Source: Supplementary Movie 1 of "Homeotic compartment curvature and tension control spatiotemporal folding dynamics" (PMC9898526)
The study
The authors film the dorsal epithelium of living Drosophila pupae where the head meets the thorax, and ask how tissue mechanics, tissue geometry and a homeotic gene, Deformed, affect the shape of the presumptive neck region.

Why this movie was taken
It is part of the basic description of normal development, with no perturbation named. Cells carry E-Cadherin::3xGFP (shown in grey), which marks adherens junctions and so outlines the cells near their apical side. Top panel: 3D view of the dorsal tissue, with head at the top, neck in the middle and thorax at the bottom; the first frame names them and shades the neck blue. Bottom panel: transverse view, described in the paper as a medial-lateral section along the neck. The printed clock is in hours after pupa formation (hAPF) and runs from 14:00 to 24:40; 33 frames imply about 20 min per frame. Pupae are usually filmed under a coverslip that flattens the middle of the tissue; whether this one was is not stated. The scale bar length is not given.

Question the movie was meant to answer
Does the shape or position of the tissue between head and thorax change during this period, and if so when, where and how?

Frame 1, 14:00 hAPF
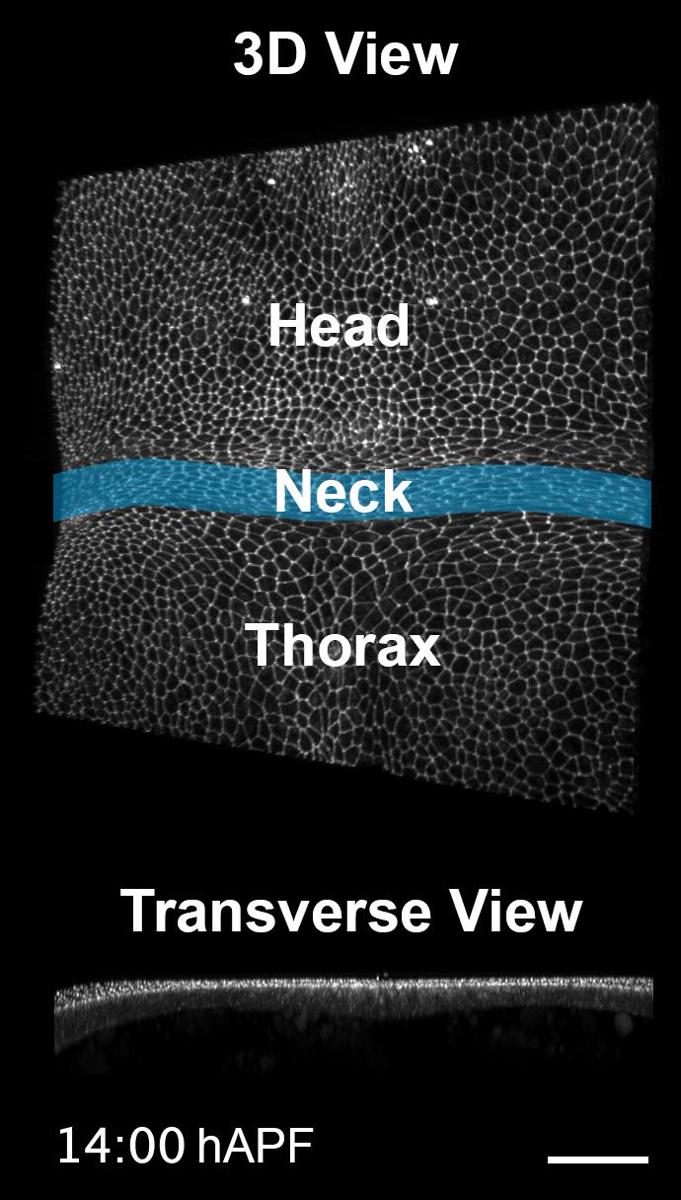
The dorsal epithelium of the pupa is a single continuous sheet at this stage, linking the future head capsule to the future thorax, with the presumptive neck as a narrow strip between them. Its cells hold together through apical adherens junctions, where E-Cadherin couples neighbours and anchors contractile actomyosin. Pulling at these junctions can therefore spread from cell to cell and reshape the whole sheet. Deformed, a Hox transcription factor, fills a strip of cells at this boundary at 14 hAPF in companion images from the same study, so it could give them distinct mechanics; neither it nor myosin is labelled here. The movie asks whether this strip keeps its place and shape. Geometry matters because tension along a curved strip produces an inward force, whereas along a flat one it produces almost none.

At 14:00 hAPF the neck has not visibly folded. In transverse section, its apical E-Cadherin forms a nearly level line, bending inward mainly toward one lateral edge. The coverslip imposes that flat middle: this recording reappears in companion movies as the coverslip-flattened example, whereas a neck filmed without flattening is arched throughout. The fainter basal edge is not level: it curves down at both flanks and bulges inward at the midline, so the epithelium is probably thicker there. Neck cells are already narrow and stretched medial-laterally, unlike the larger, rounder polygons of much of the head and thorax. That suggests anisotropic stress along the strip, but oriented growth or earlier rearrangement could also produce it, and shape alone does not measure tension.

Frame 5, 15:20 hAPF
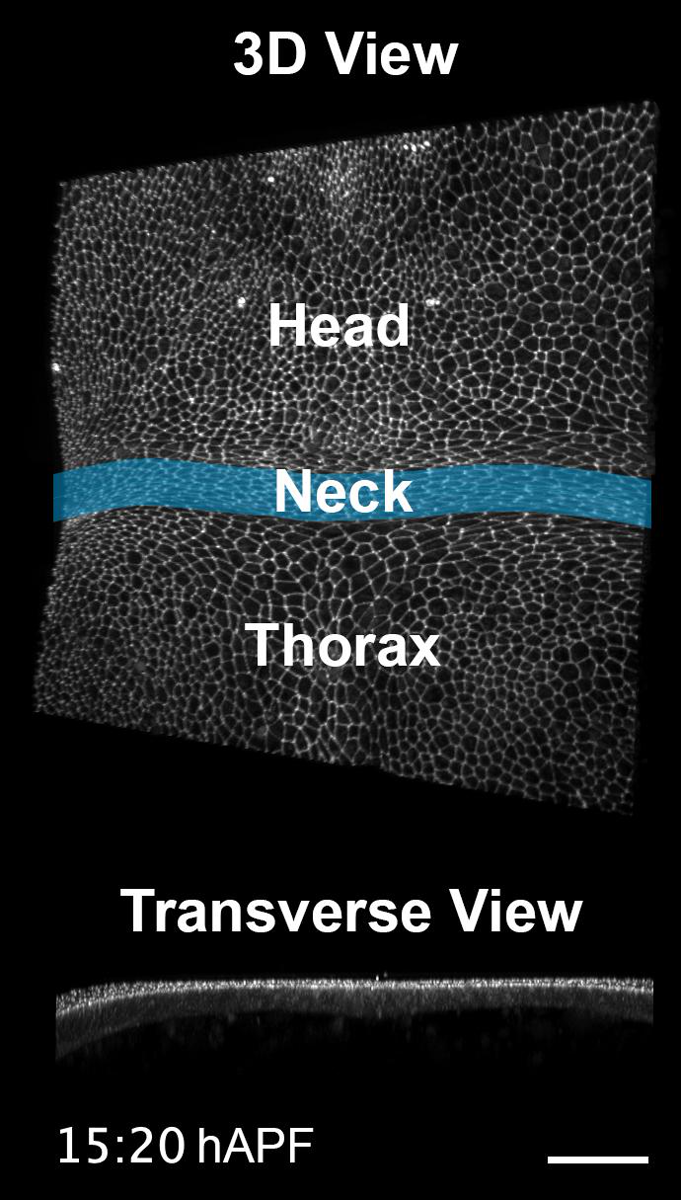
The sheet is remodelling in its own plane before any fold appears. Many thorax cells, and some in the head, round up and enlarge between 14:00 and 15:20 hAPF, and parts of the thorax then hold smaller, more tightly packed cells. This fits mitotic rounding followed by division, and in other studies the pupal notum divides at about this stage. Chromosomes are unlabelled, so some of the fine-grained look could instead be apical constriction.

Cells along the neck and its head and thorax borders look slightly thinner and more stretched medial-laterally, so the strip's anisotropy seems to be building. Line tension along the neck, or a pull or push from the dividing territories beside it, could each do this.

The neck's apical surface stays level at the midline, with at most a slight extra drop at the lateral edge that already curved. If tension is rising, it is not yet producing visible inward movement. The neck shading keeps a fixed outline, so it cannot show whether the neck cells have shifted.

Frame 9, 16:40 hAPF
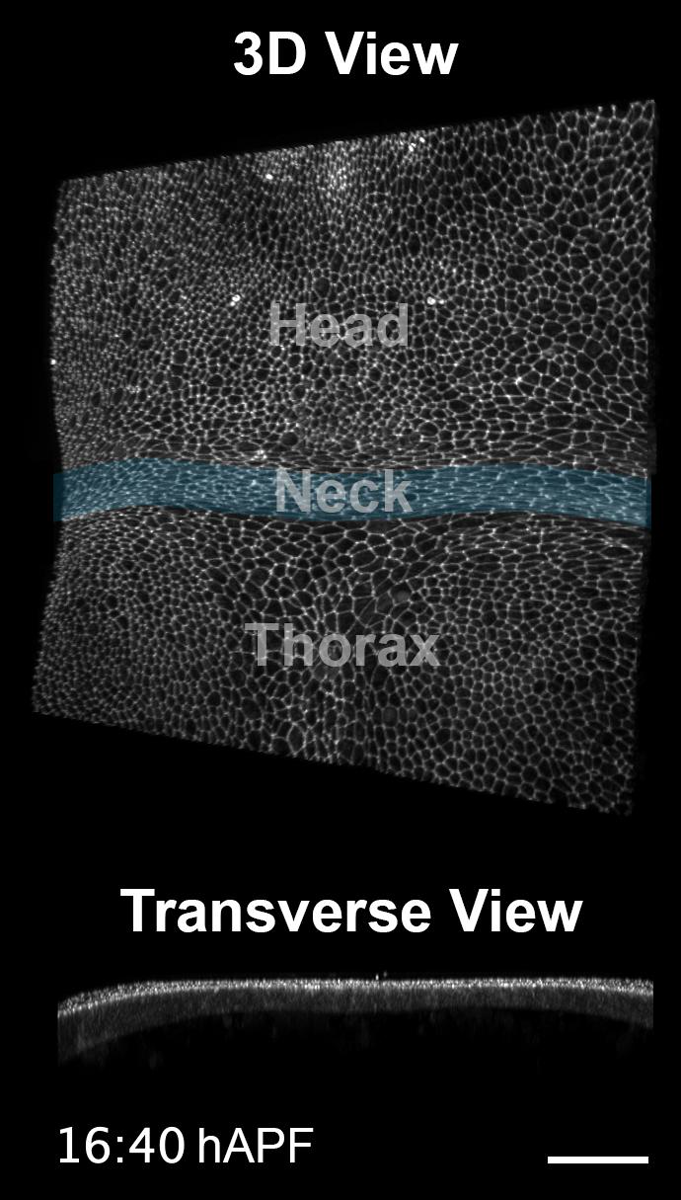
The head and thorax are still subdividing their cells within the plane of the sheet, and the neck between them stays unfolded. In the lateral head, cells shrink to about four fifths of their earlier apical area while more of them occupy the same region, and outsize rounded cells stay scattered among them. This supports division more than apical constriction, since the packed tissue does not sink visibly. Rounded cells also stand out in the posterior head near the midline, but the cells of that patch were already small at 14:00, so their packing is not new. The lateral thorax is finely packed, while cells near the thoracic midline stay larger and some still round up. Division is therefore patchy in timing, as in the notum, where one wave of divisions peaks around 16 hAPF (PMC4811803).

Neck cells and the rows bordering them remain thin and aligned medial-laterally despite this turnover next to them. Something must keep maintaining that alignment, probably sustained tension along the strip or stress from its neighbours. The fading shading exposes these cells better, so their clearer outlines are not evidence of further stretching.

In section, the neck's apical line is essentially unchanged: level medially and curved down laterally. Its basal edge is already shifting: the midline bulge grows shallower while the edge deepens slightly at the more curved flank. The epithelium is probably being redistributed or remodelled basally before its apical surface moves.

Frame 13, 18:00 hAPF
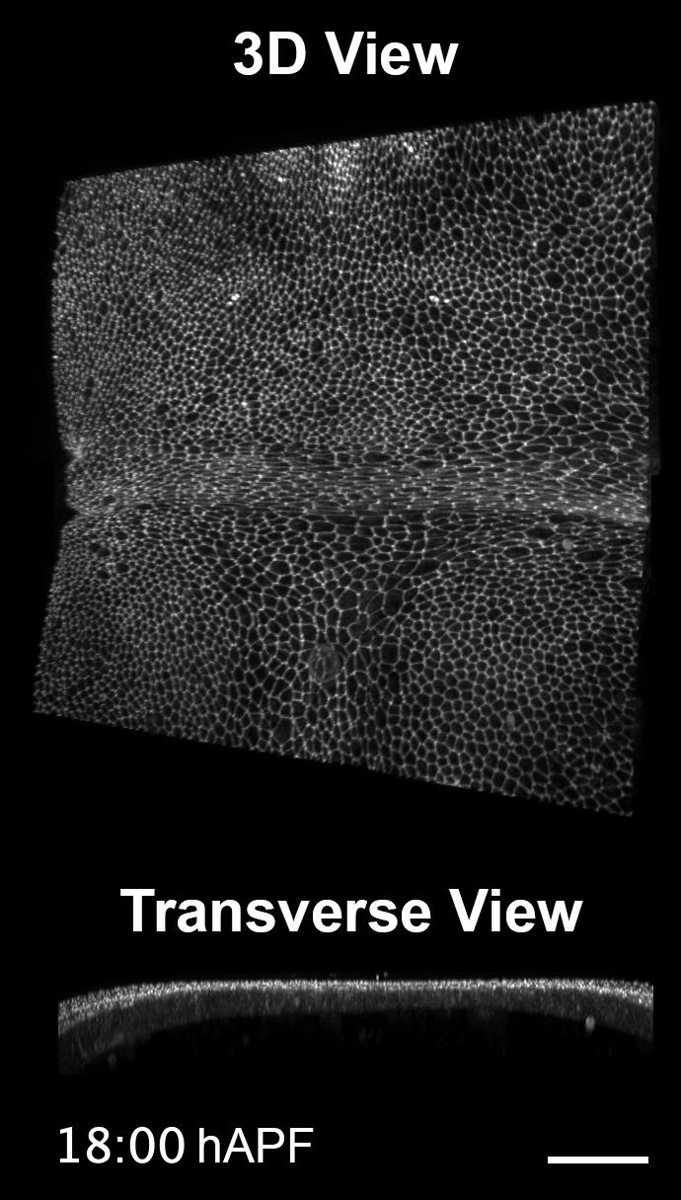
The neck is starting to sink at both lateral ends while its middle stays level. In section, both ends begin to drop at about 17:00 hAPF, and by 18:00 they have descended by the same amount, roughly half the thickness of the neck epithelium. Two creases, at the head-neck and neck-thorax borders, notch one lateral edge of the surface view; the other end sinks as much but is seen at an angle that hides it. This is where tension along the strip would be expected to act first, because only the curved flanks can turn it into inward force, while the coverslip keeps the middle flat. Lateral constriction or pulling from below could do the same.

The neck's basal edge takes part too. It descends at both flanks at least as far as the apical line, and the bulge beneath the midline has gone, so the reshaping is not purely apical.

Neck cells look thinner and more closely aligned, and the wavy neck-thorax border has straightened into a sharp line. Straightening is what a border under rising tension would do, though a myosin reporter or laser cuts would be needed to show it. The stronger E-Cadherin signal there may simply reflect crowded junctions.

Larger cells in the head give way to smaller, more uniform ones, so division continues there. Occasional rounded cells within the neck suggest it divides too.

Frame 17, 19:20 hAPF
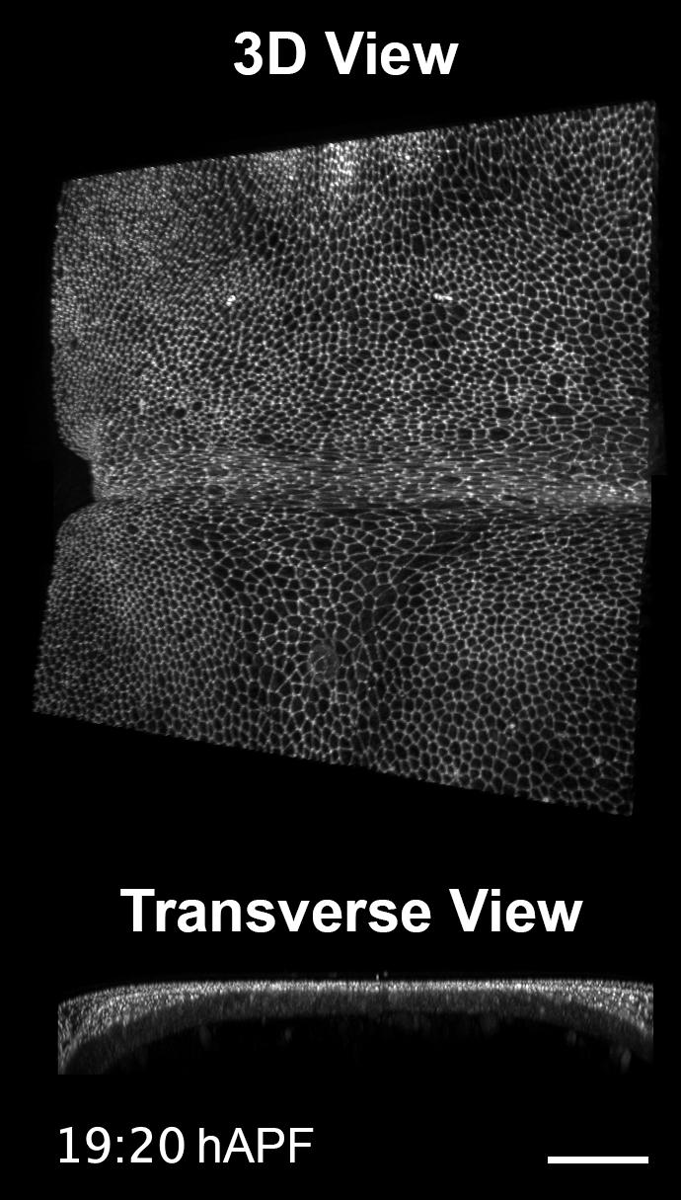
The neck is now folding inward at both flanks, while its middle holds level. In section, both lateral ends have descended by nearly the same amount and speed since 18:00 hAPF, by a little more than the thickness of the neck epithelium. The E-Cadherin signal spreads into a wedge at each end, probably because the sinking neck separates in depth from the less displaced tissue beside it. In the surface view only one flank shows this as a recess, where the two creases have merged. That flank started lower and is seen at an angle, and its recess is partly the sheet dropping below the imaged volume, so the one-sided gap is not evidence that it folds first.

This lateral-first spread continues to favour tension acting on curvature, although local constriction or pulling from below remains possible. Posterior head cells beside the recess crowd and tilt toward it, as if drawn in with the neck. Thorax rows along the border stay thin and medial-laterally aligned.

Rounded cells still appear within the neck and posterior head, so folding probably proceeds alongside division.

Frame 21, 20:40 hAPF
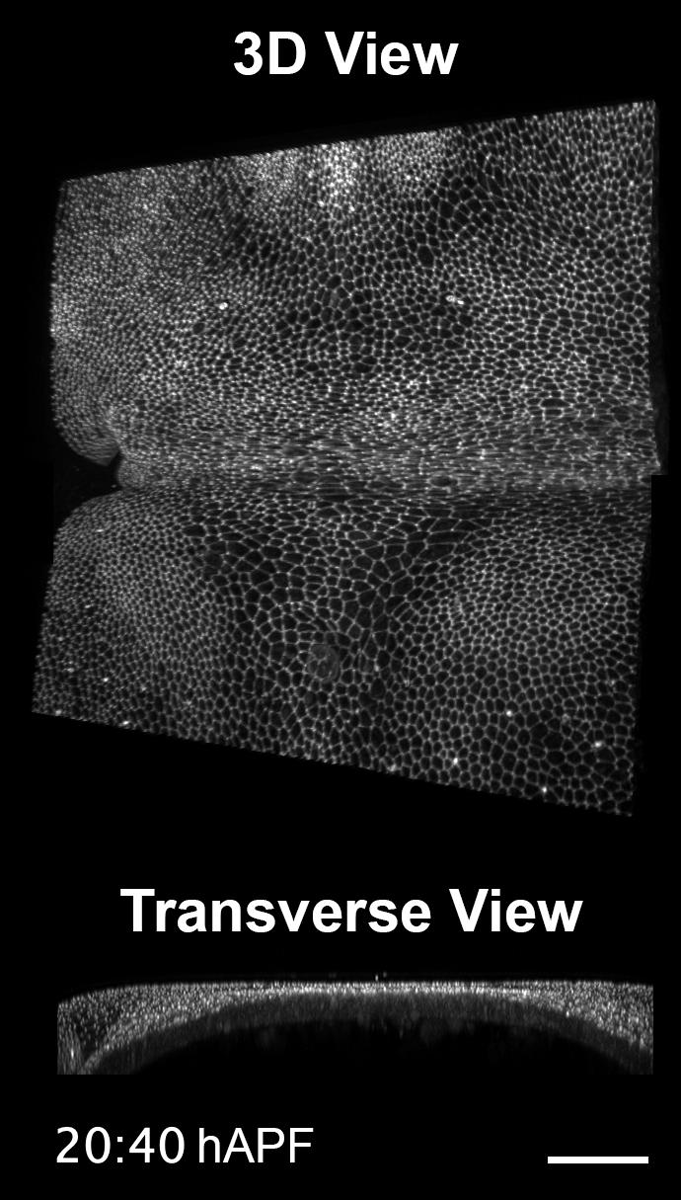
The neck's infolding is spreading from both flanks toward the midline. In section, a curved lower layer now separates from the level upper tissue over more of each side, leaving a shorter stretch where the two meet. The lower layer is probably the neck and the upper layer adjacent head and thorax. At the flank with the open recess, head and thorax bulge toward each other across it. This progression fits tension acting on curvature: each inward step would bend neighbouring neck, giving tension there something to act on. Progressive constriction could look similar. At the midline the basal edge has just begun to descend, while the apical line there has barely moved.

The fold also draws in its surroundings. The thorax moves headward as a sheet by about one cell diameter, and the anterior and middle head move a little less toward the neck. The neck-thorax border also shifts about a cell diameter toward the head, though a sinking strip seen obliquely could account for some of this. Posterior head cells beside the neck become smaller, crowded and flattened medial-laterally, blurring the head-neck boundary. They are probably being compressed between the two movements or drawn into the fold; tilt away from the viewer may exaggerate the crowding. Midline thorax cells remain large, so the compression is asymmetric. Occasional rounded cells suggest that some division continues in and near the neck.

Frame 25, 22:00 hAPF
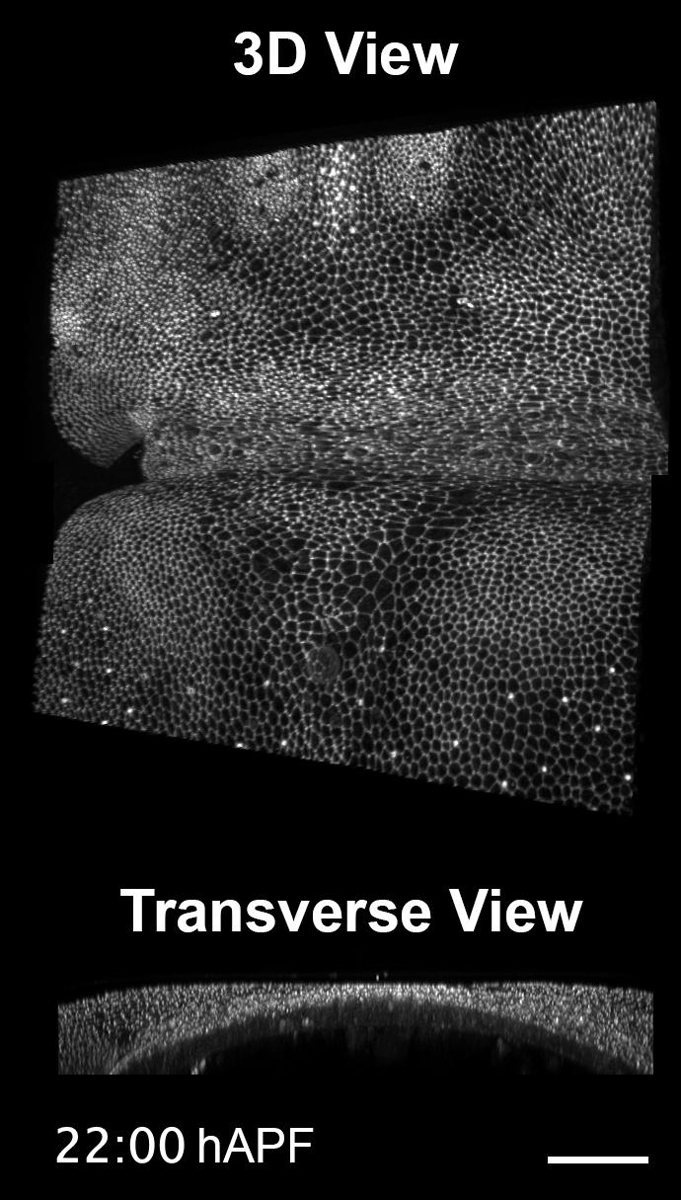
The neck keeps folding inward, and the fold has now reached the midline. In section its lower layer has become a deep, nearly symmetric arch; both flanks descend at the same rate, and its crest has started to drop, by more than half the thickness of the neck epithelium since 19:20 hAPF. The middle is therefore no longer held level, although it still lies close to the surface.

Larger rounded cells appear in the neck, few at 20:40 and scattered along much of it by 22:00 hAPF. Neck cells are therefore probably dividing more. Their apical surfaces are not uniformly shrinking, which weakens apical constriction as the sole driver. Division could also relax stretched cells while the strip as a whole stays under tension.

Both neighbours converge on the fold. Bright E-Cadherin spots in the thorax shift headward, near the midline as well as laterally, by about one to two cell diameters. The neck-thorax border moves about as far at the midline but less laterally, where tissue between spots and border may be compressing or entering the fold. Spots near the anterior head midline move toward the neck just as far, while the middle of the head moves less, so the head is probably shortening between them. The thoracic spots grow more numerous and are widely spaced, so they are probably bristle-lineage cells with small apices, as known in the notum, though no lineage marker confirms this.

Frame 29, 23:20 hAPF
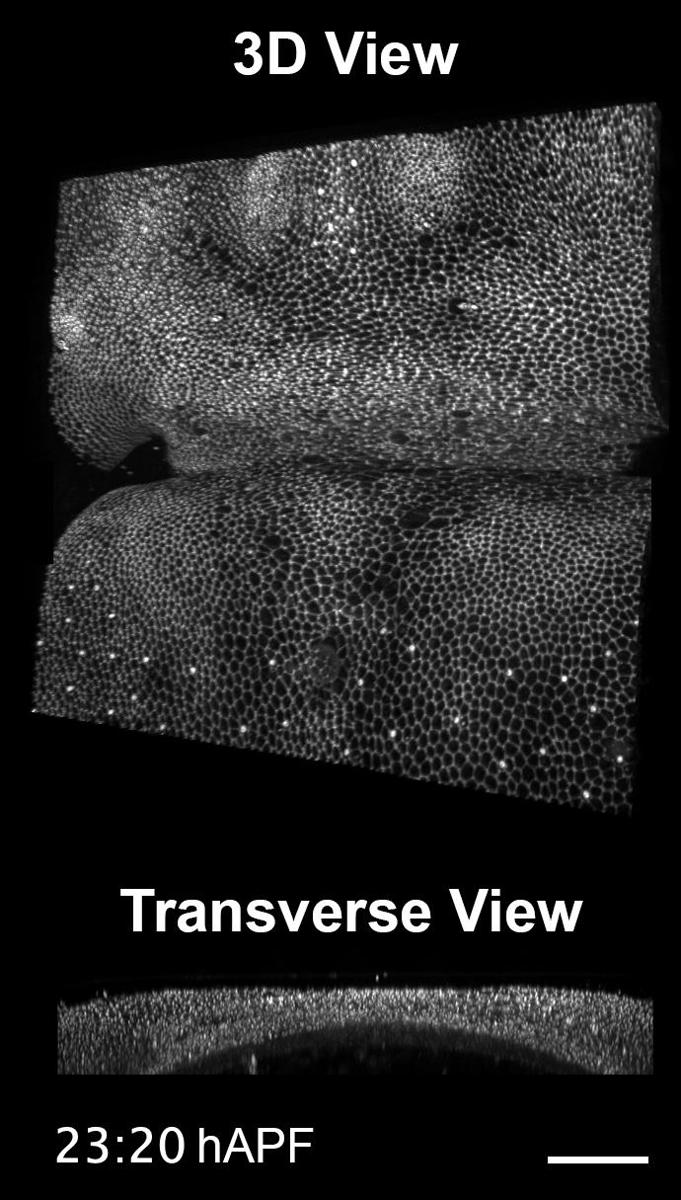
The neck is now sinking along its whole medial-lateral length, and the midline, which had begun to drop earlier, descends about as fast as the flanks. In section its lower layer has pulled clear of the surface as a continuous arch; at the midline it lies nearly two neck thicknesses below its level at 19:20 hAPF. This is expected if inward bending spreads until tension has curvature to act on everywhere. A second recess opens at the other flank from about 23:00 hAPF, when the neck there sinks below the imaged volume; that flank has been descending all along. Pulling from below remains possible.

The thorax is feeding this movement or being compressed by it: its E-Cadherin-bright spots shift toward the neck by one to two cell diameters, at the midline as much as at the sides, while its border moves much less and begins to overhang the neck. Spots in the anterior head move toward the neck by a similar distance, but landmarks in the middle of the head move little. The posterior head cells also slide toward the midline from both sides, as if hauled in by a shortening strip, though perspective on sinking tissue may contribute.

Rounded neck cells are still common at 23:00 but fewer stand out by 23:20 hAPF, so the division burst is probably waning. Large thoracic midline cells give way to smaller ones, consistent with the later notum division wave that peaks around 23 hAPF (PMC4811803).

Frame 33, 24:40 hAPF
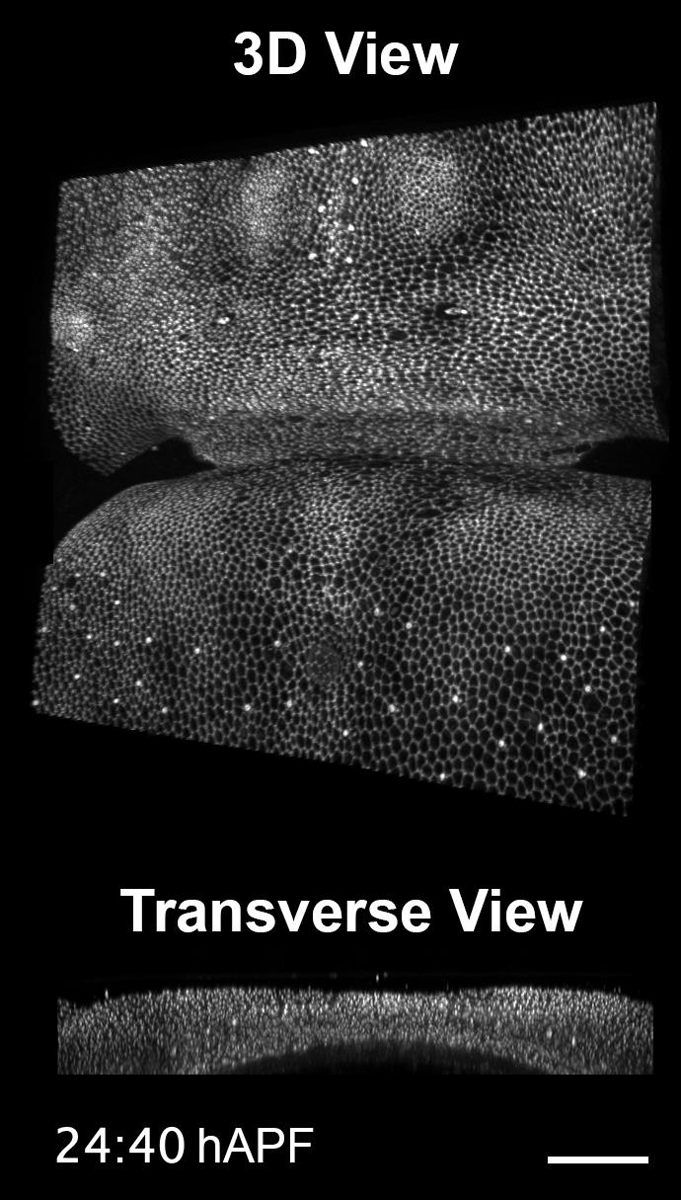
The neck is still sinking as a curved whole rather than settling at a final depth. In section, the midline of its arch drops by almost another neck thickness while staying bowed, and its flanks pass out of the imaged volume on both sides. The recesses widen inward as more of each flank reaches that floor, faster on the side that opened last, but this does not mean that flank is catching up: the arch was already nearly symmetric. Tension along a fully curved strip would do this, though pulling from below still could; only cutting the strip or its attachments would separate them.

Both neighbours are closing over the neck. The thorax bulges headward, and its E-Cadherin-bright spots keep shifting toward the neck by one to two cell diameters, laterally and at the midline. Bright spots in the anterior head also continue toward it, now more slowly, while landmarks nearer the neck hardly move, so head tissue between them is probably compressing. Head cells still slide toward the midline from both sides. The head-neck border, blurred earlier, sharpens into a ledge.

Rounded neck cells become rarer, so folding continues as division wanes. Large head and anterior thorax cells give way to smaller ones, probably by late division.

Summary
The neck is a strip of medial-laterally stretched epithelial cells, joined by E-Cadherin junctions to the head and thorax, that folds inward from its flanks to its midline. From 14:00 to 16:40 hAPF its apical surface stays unfolded while cells in head and thorax round up and give way to smaller ones, probably by division. Both flanks start to sink at about 17:00, and by 18:00 the neck-thorax border has straightened. The flanks then descend at similar rates. The midline begins to drop at about 20:40, has clearly left its level by 22:00 and sinks as fast as the flanks by 23:20. At 24:40 the whole arch is still descending while head and thorax, which converge on it from both sides, close over it. Tension along the strip could explain this order, because it pulls inward only where the strip curves, and each inward step would bend the neighbouring neck. Pulling from below or local constriction could contribute; neither forces nor myosin were measured in this movie.

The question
Yes. The movie answers whether, when and where clearly, and how only partly. The tissue between head and thorax changes from a nearly level strip at 14:00 and 16:40 hAPF to a deep fold. Sinking begins at both lateral ends at about 17:00, reaches the midline between 20:40 and 22:00 and involves the whole strip by 23:20. At 24:40 it has not stopped. The neck-thorax border also shifts headward, partly perhaps because the sinking strip is seen obliquely. The movement here is a progressive, lateral-to-medial infolding, but this pupa is the coverslip-flattened example of companion movies. Without flattening the neck is arched from the start and its midline sinks along with its flanks, so the flat middle probably delays the midline here. In other companion movies, a neck cut across recoils both apically and basally, which shows tension along it, and a flattened neck severed at both flanks stays almost flat. Both support tension acting on curvature. The final depth is unknown because the flanks leave the imaged volume, and Deformed's role needs perturbations.

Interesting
Larger rounded cells become common along the neck from about 22:00 to 23:00 hAPF, during folding, then grow rare. Division may relax stretched cells or help the strip deform. I am fairly sure they are mitotic, but unsure of their function. A histone marker would confirm mitosis, and blocking division with string RNAi would test whether folding needs it.

At 14:00 the neck's basal edge bulges inward beneath the midline; the bulge is gone by 18:00, before the apical midline moves. Companion images show a broad midline patch of basal myosin and F-actin at 14 hAPF that is a narrower band by 18 hAPF, so basal contraction may reshape the strip first. The change is clear in one animal, but the link is a guess. Filming basal myosin with the section, and cutting the basal side only, would test it.

Two rounded patches of small, dense cells flank the anterior head midline by 22:00, with E-Cadherin-bright spots between them. They may be forming lateral ocelli, with bristle cells between; in the adult, six small bristles lie between the ocelli (PMC9805374). I am moderately confident from position. Eyes absent or Elav staining, with a bristle-lineage marker, would test this.

